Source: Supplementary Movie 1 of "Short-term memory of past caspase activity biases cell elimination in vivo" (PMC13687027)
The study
The authors image the Drosophila pupal notum, a single-layer epithelium of the thorax, live, and ask how effector caspase activity in a cell relates to whether it dies or survives.

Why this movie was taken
It is one of the large datasets used to segment and track cells and measure caspase signal in each. Unperturbed pupa, about 16 h after pupa formation at the start. Top row: E-cad::mKate, marking cell contours (left); GC3Ai, a GFP-based effector caspase sensor expressed with pnr-Gal4 (middle); merge, E-cad magenta and GC3Ai green (right). Activated GC3Ai is stable, so brightness reflects accumulated activity; its rate of increase is the proxy for current activity. Bottom row: segmented outlines; tracking, one colour per cell; mean GC3Ai per cell, dark blue low, yellow high. Border cells, sensory organ precursors and briefly tracked cells were excluded from analysis. Local z-projections, one frame per 5 min, clock in hr:min from 00:00 to 14:40. Anterior left, posterior right. Scale bar 50 µm.

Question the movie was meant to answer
Where and when does the caspase sensor signal appear across the tissue, and how does it vary between cells over time?

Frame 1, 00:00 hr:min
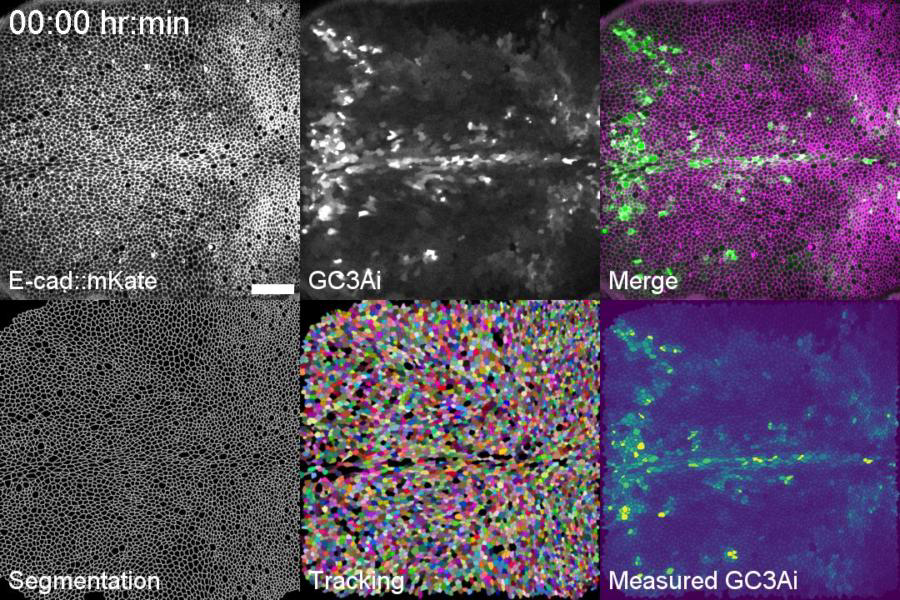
The pupal notum is a single sheet of epithelial cells bound by E-cadherin junctions, and it remodels by dividing, rearranging and eliminating cells without opening gaps. In this tissue, other work shows that doomed cells usually activate effector caspases (Drice, Dcp-1) before neighbours squeeze them out basally, while survival signalling through EGFR/ERK and the inhibitor Diap1 hold caspases in check. GC3Ai becomes fluorescent when effector caspases cleave it, so following each outlined cell can test whether activation commits it to die.

At the start, about 16 h after pupa formation, caspase activation is already regional and uneven. Cells along the midline, many stretched anterior to posterior, form a GC3Ai-positive stripe, and an anterior band holds clusters of very bright cells; posterior cells show fainter patches, and most of the lateral tissue is dim. Within these regions, bright cells sit beside weak ones, so position alone does not set the level. The E-cad network remains continuous through the positive regions, so many cells with past caspase activity are still in the sheet. Because activated sensor is stable, one frame cannot separate ongoing activation from an earlier pulse, and faint patches may partly reflect uneven pnr-driven expression. The coming rate of increase, and each cell's fate, must tell.

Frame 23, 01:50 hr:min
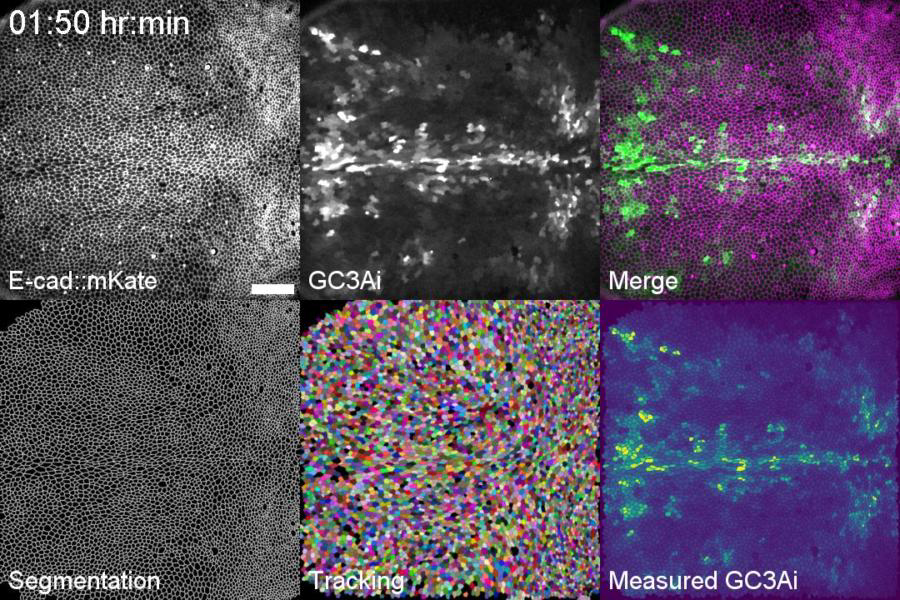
Effector caspases are now being activated in new groups of posterior cells. Two patches on either side of the midline were faint at the start; they brighten gradually from the outset and contain strongly GC3Ai-positive cells by 01:50. Their rough mirror symmetry points to a patterned developmental input, perhaps locally low EGFR/ERK survival signalling or compaction, rather than random cell damage. A rise this local is hard to explain by driver expression alone, so it supports real activation here.

Midline cells also gain signal and form a more continuous stripe, while most lateral cells stay dim. Elsewhere, bright signal disappears, notably between the anterior-lateral cluster and the midline, where it first breaks into clusters of small dots that shift between views and are mostly gone by about 01:30. These are probably fragments of dying cells, perhaps being cleared beneath the sheet, so their loss fits elimination better than caspase shut-off. The E-cad network stays closed throughout, and the large rounded cells, probably mitotic, become scarcer over the first 80 minutes, suggesting that a division wave is ending; in other nota, one wave peaks around 16 h after pupa formation (PMC4811803).

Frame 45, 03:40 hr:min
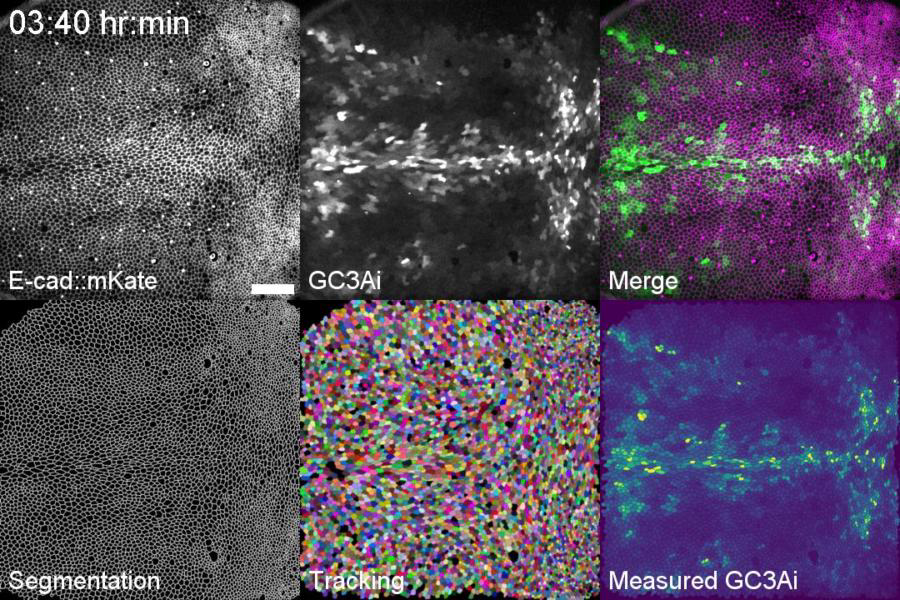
Caspase activation keeps building in the posterior notum, while the anterior band loses many of its brightest cells. The two posterior patches gain strongly GC3Ai-positive cells, mostly after about 02:45, and spread into a nearly continuous transverse band meeting the midline stripe. Because stable sensor adds up, this rise means caspases are still being activated there. The posterior midline also gains bright cells, whereas lateral cells stay mostly dim. Anteriorly, the dimming probably combines elimination with dilution or slow sensor turnover, since a few bright lateral groups seem to persist within an intact sheet. Such persistence hints that activation need not mean prompt death, though tracks are needed to prove it.

Anterior midline cells become slightly more stretched along the anterior-posterior axis, suggesting regional tension or squeezing from the sides. A few enlarged, rounded cells, probably mitotic, still appear in the posterior half of the sheet, for example from about 02:05 to 03:00; they are far sparser than at the start of the movie, so they look like scattered late divisions rather than a new wave.

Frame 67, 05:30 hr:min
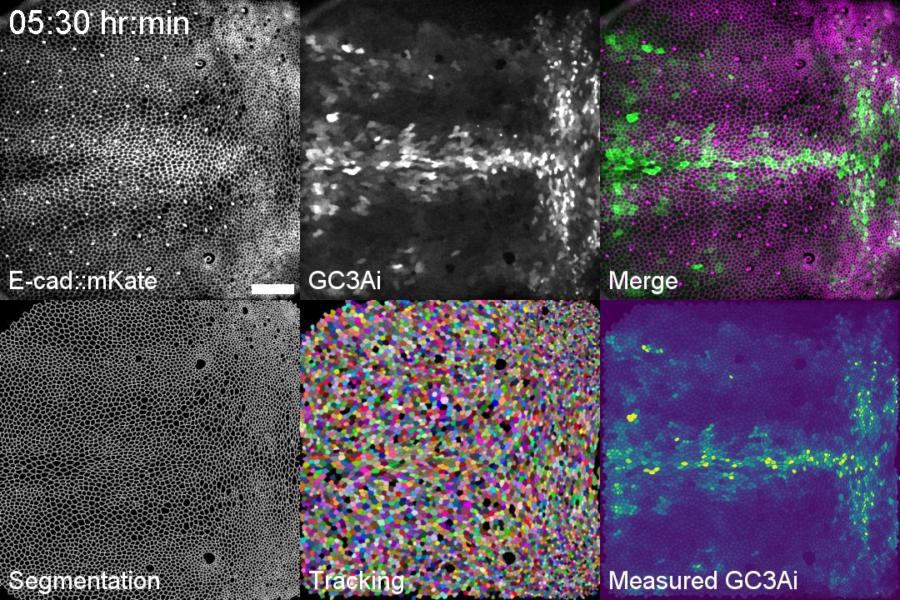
Effector caspase activation is now building along the posterior midline and in the transverse band at a similar pace. Posterior midline cells gain GC3Ai steadily and by 05:30 form a broader, almost unbroken bright stripe running into the band. The band also recruits signal farther laterally on both sides, while the lateral notum beside the midline stays dim. Caspase inputs therefore seem to remain regionally patterned, with neighbours still differing strongly inside each positive zone.

The sheet now begins to flow anteriorly: its anterior half moves about 8 to 12 µm in these 110 minutes and the posterior midline about 3 µm, whereas it had moved by only a few micrometres before. The anterior midline keeps many positive cells but loses some of its brightest stretched ones, which may be eliminated or simply carried toward the edge of view. A conspicuous bright spot lateral to the anterior midline stays visible throughout, but it spreads over several cell outlines and changes shape, so it may lie beneath the sheet and cannot prove survival. Anterior midline cells also look less stretched than at 03:40, perhaps because rearrangement, cell loss or flow has relaxed local tension. The E-cad network remains without gaps.

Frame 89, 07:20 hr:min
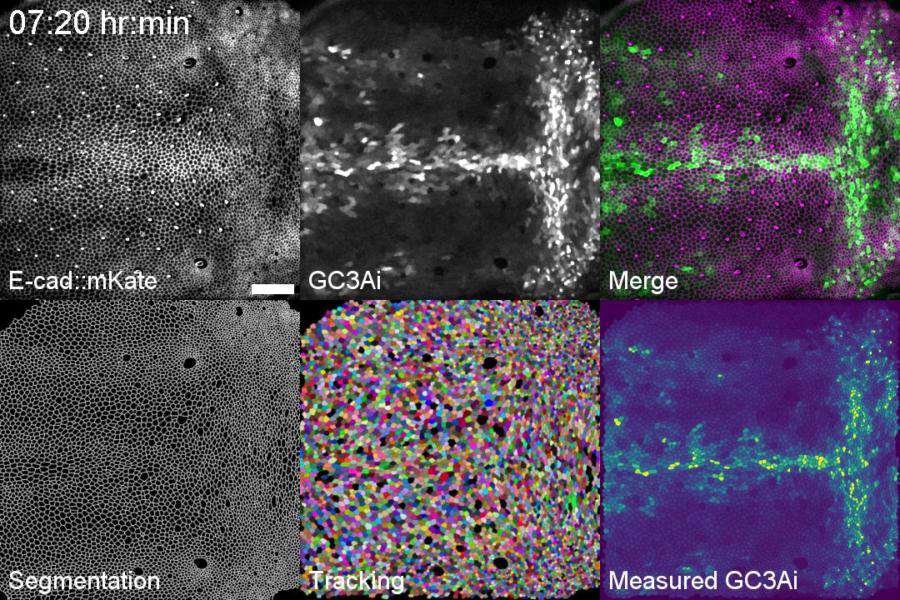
Effector caspase activation is now strongest in the posterior transverse band, which gains GC3Ai-positive cells steadily over the whole interval. The band becomes denser, reaches farther laterally on both sides and gains signal at its posterior edge. At its lateral ends the new signal consists largely of small round spots, which could be activated cells packed tightly together or fragments of eliminated ones. Cells in and behind the band lie slightly elongated across the body axis but are not measurably larger than at 05:30, so stretching is still mild. The lateral notum stays dim, so activation remains patterned.

The epithelium continues to flow anteriorly, by about 14 µm in its anterior half and 6 to 10 µm posteriorly, and the large sensory organs on opposite sides move about 7 µm farther apart. Flow may therefore bring some already positive cells in posteriorly and carry others out of view.

Along the midline, the bright stripe stays tightly confined. A branching arc of positive cells beside it remains recognisable throughout, and its GC3Ai edges follow closed cell outlines, direct support for caspase-positive cells surviving for hours within the sheet. The E-cad network remains closed.

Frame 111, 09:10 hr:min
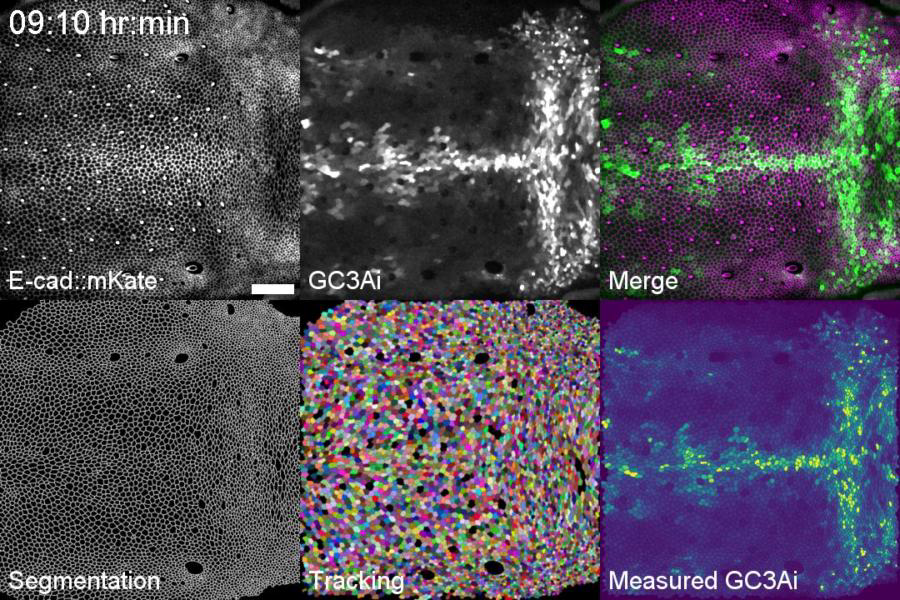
Effector caspase activation continues in the domains already set up, and now extends behind the posterior band. Elongated GC3Ai-positive cells fill in at the tissue's posterior edge, most clearly after about 08:15, partly because anterior flow carries them into view. The posterior midline stripe also gains signal late in the interval, as cells there accumulate cleaved sensor. A new site appears too: from about 08:30, cells on the lateral side of the large posterior sensory organs begin to turn positive on both sides, suggesting a local input linked to the organs. The rest of the lateral notum stays dim, except for one small cell, rich in E-cad at its narrow apex, that becomes faintly positive from about 08:40.

The anterior pattern is mostly carried along rather than renewed. An isolated, very bright spot beside the anterior midline shifts anteriorly with its surroundings and stays bright throughout, but it covers several cell outlines without matching them, so it could be material beneath the sheet rather than surviving cells. The farther anterior-lateral cluster weakens as it nears the edge of view, so its loss need not mean death. The large sensory organs on opposite sides move apart by roughly 10 µm, so the sheet widens as it flows anteriorly. Its junctional network stays closed.

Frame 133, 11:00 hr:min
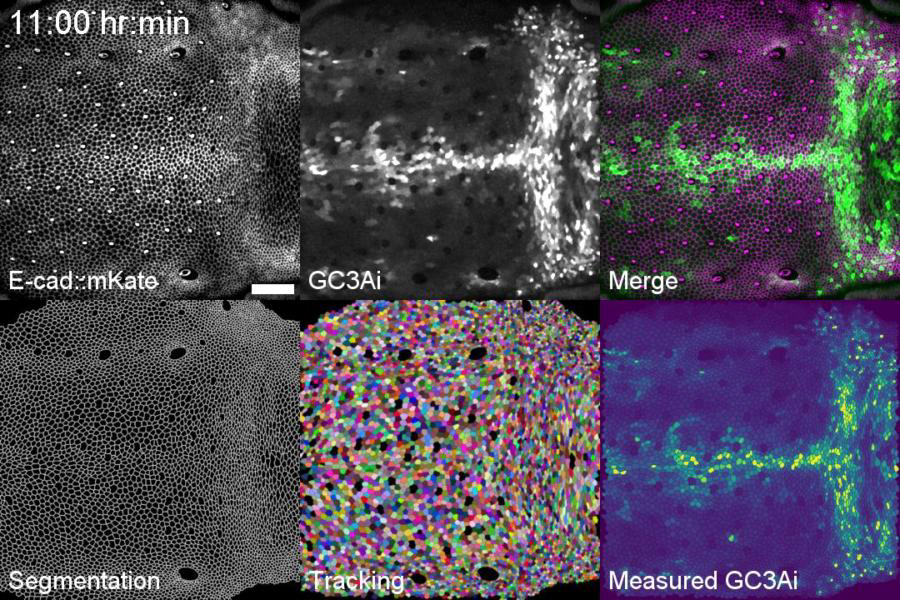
One cell in the dim lateral notum now dies and leaves the sheet. It is only faintly GC3Ai-positive at 09:10, brightens steadily and peaks at about 10:50; meanwhile its small, E-cad-rich apex narrows to a point, and its outline has closed by about 10:50. The bright signal then broadens under the closed junctions, as expected for a cell body that has been extruded basally. Caspase signal therefore built up for about two hours before closure, and the neighbours stayed dim, so a cell-autonomous trigger is more likely than a spreading regional signal.

Elsewhere, activation persists in its established domains. The posterior midline gains GC3Ai more strongly than before, and the cells lateral to the large posterior sensory organs keep brightening. The positive arc beside the midline still fits intact cell outlines as it travels anteriorly, so those cells survive while the lateral one dies. The isolated bright spot beside the anterior midline is carried out of view. In the posterior band, dense GC3Ai-positive cells become clearly elongated across the body axis while opposite sensory organs separate by about another 13 µm, suggesting mediolateral stretching. Band brightness changes little, so the main change there is probably deformation and redistribution.

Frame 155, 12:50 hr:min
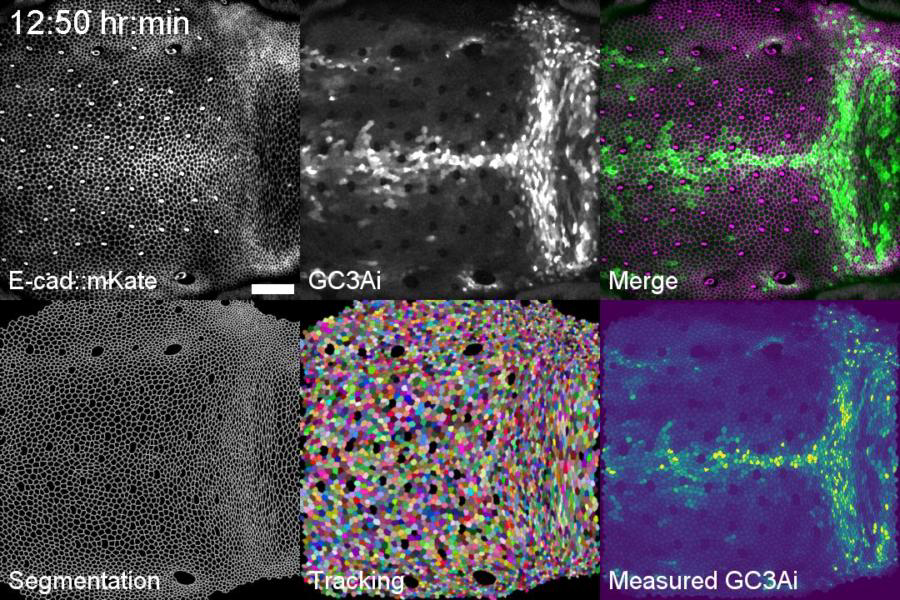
The lateral cell that left the sheet around 10:50 persists as a GC3Ai-positive remnant, probably beneath it. The signal falls to about half its peak by 11:55 but is still visible at 12:50 as a blurred, changing shape, while the cells above it keep a closed junctional network. Bright GC3Ai in this projection can thus outlast a cell's extrusion by two hours, and only signal that fits a cell outline shows survival. The arc of positive cells beside the anterior stripe meets that test: its GC3Ai edges follow the same closed outlines throughout, drifting slightly anteriorly. Caspase activation can therefore precede different outcomes.

Positive cells continue to brighten around the posterior-lateral large sensory organs on both sides, suggesting a sustained local input linked to the organs, though driver expression could contribute. In the posterior band, cells become still more elongated across the body axis, and a dimmer zone widens at the midline behind its front, where cells also have larger apical areas. With opposite organs separating by about 8 µm more, stretching and perhaps folding probably redistribute or dilute the signal there, so new activation is hard to isolate.

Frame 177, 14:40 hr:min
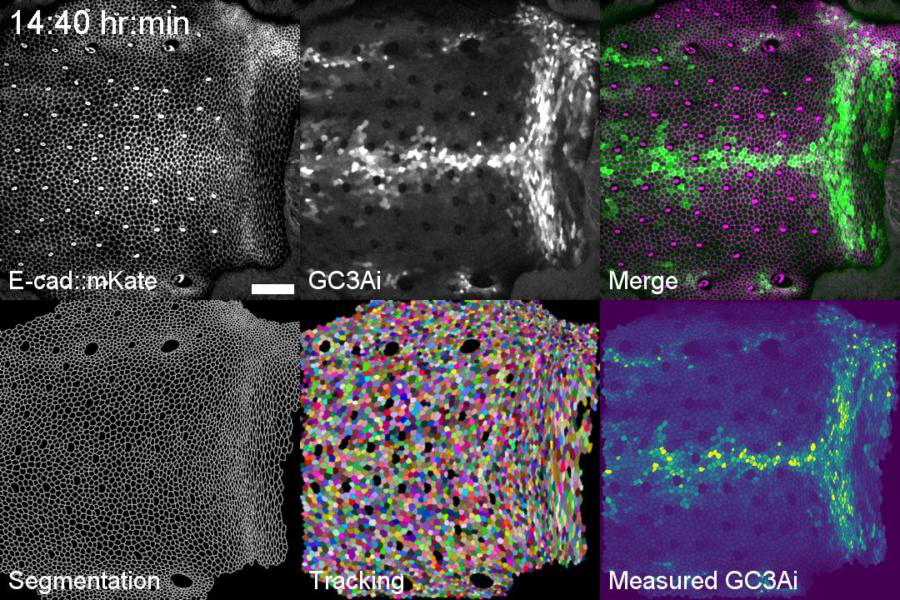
The posterior epithelium is probably curving or folding out of the imaged layer, so its falling GC3Ai signal says little about death. Its rear margin retreats from about 14:10, most abruptly between 14:20 and 14:40, when outlined cells drop out along the edge and bright posterior-lateral groups leave view. The remaining band is narrower and its cells stay stretched across the body axis; opposite large sensory organs separate by about 9 µm more, so mediolateral stretching continues.

Ahead of it, the caspase map barely changes. The midline stripe and the arc of positive cells beside it persist with slight anterior drift, and the arc still fits the same intact outlines, favouring tolerance of accumulated caspase activity over prompt elimination. One anterior-lateral row becomes more conspicuous, suggesting continued local activation. The remnant of the extruded lateral cell condenses into a bright dot at about 13:30 and is gone by about 13:50, probably degraded or cleared. Two other small round spots in the dim lateral notum, each close to a small bristle organ, were already present at 12:50; they vary in brightness from one frame to the next and are still there at 14:40, so they are more likely fragments or small cells below the sheet than newly activated epithelial cells. The junctional network in the main sheet remains closed.

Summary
The pupal notum keeps its E-cad-bound sheet closed while effector caspases become active in patterned groups of cells. At 00:00, GC3Ai marks a midline stripe and an anterior band, with bright cells beside dim ones. Two near-symmetric posterior patches brighten gradually from the start and by 03:40 form a transverse band, which strengthens and spreads laterally through 07:20. The posterior midline gains signal to 05:30 and again from about 08:15 to 11:55. The sheet flows anteriorly from about 03:40 and widens throughout, so later changes mix activation with transport. Posterior cells stretch across the body axis, most clearly after 09:10, and by 14:40 the rear margin probably folds out of the imaged layer.

An arc of positive midline cells keeps intact outlines from 05:30 to 14:40. In contrast, one lateral cell brightens from about 08:40, closes its apex by about 10:50 and leaves a GC3Ai-positive remnant until about 13:45. Caspase activation therefore seems compatible with either survival or death. In other work, EGFR/ERK signalling restrains cell death in this tissue and extra Diap1 blocks it (PMC12992536); their roles are not visible here.

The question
The movie answers where and when clearly, and variation between cells partly. Accumulated caspase signal is concentrated along the midline and anteriorly at 00:00, then builds in the posterior band (03:40, 07:20) and posterior midline (05:30, 11:00), while most lateral cells stay dim. Cells beside the large posterior sensory organs join from about 08:30. The measured-GC3Ai maps show strong differences between neighbours throughout. In the study's hid-depleted pupa, the band and much of the midline signal are sparse, which argues that the pattern reflects Hid-dependent caspase activation more than driver expression, although its display scaling may differ. The midline stripe and adjoining arc persist at 11:00 and 14:40, favouring survival of many positive cells. However, stable sensor records past activity, extruded remnants stay bright for hours, and flow and folding affect local brightness. The movie does not show what separates survivors from dying cells.

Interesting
1. Sensory-organ cells appear as dark holes in GC3Ai, even near positive cells (11:00, 14:40), while cells lateral to the large posterior organs become positive from about 08:30. Sensory-organ cells may resist caspase activation, or simply express or show little sensor. The pattern is fairly clear; the cause is uncertain. A co-expressed constitutive fluorophore and cleaved-Dcp-1 staining would test it.

2. The posterior band coincides with tissue that later stretches and probably folds, while opposite large organs separate by about 40 µm between 07:20 and 14:40, after about 26 µm before that. Caspases may help shape the fold, or share its patterning cues. Confidence in a causal link is low. Inhibiting caspases there with p35 and imaging in 3D would test it.

3. Midline cells change from stretched along the body axis (00:00, 03:40) to rounder (14:40), yet the stripe stays positive. Caspase state may thus be independent of sustained stretch. Confidence is moderate for shape, low for mechanism. Laser ablation of junctions plus per-cell sensor rates would test it.

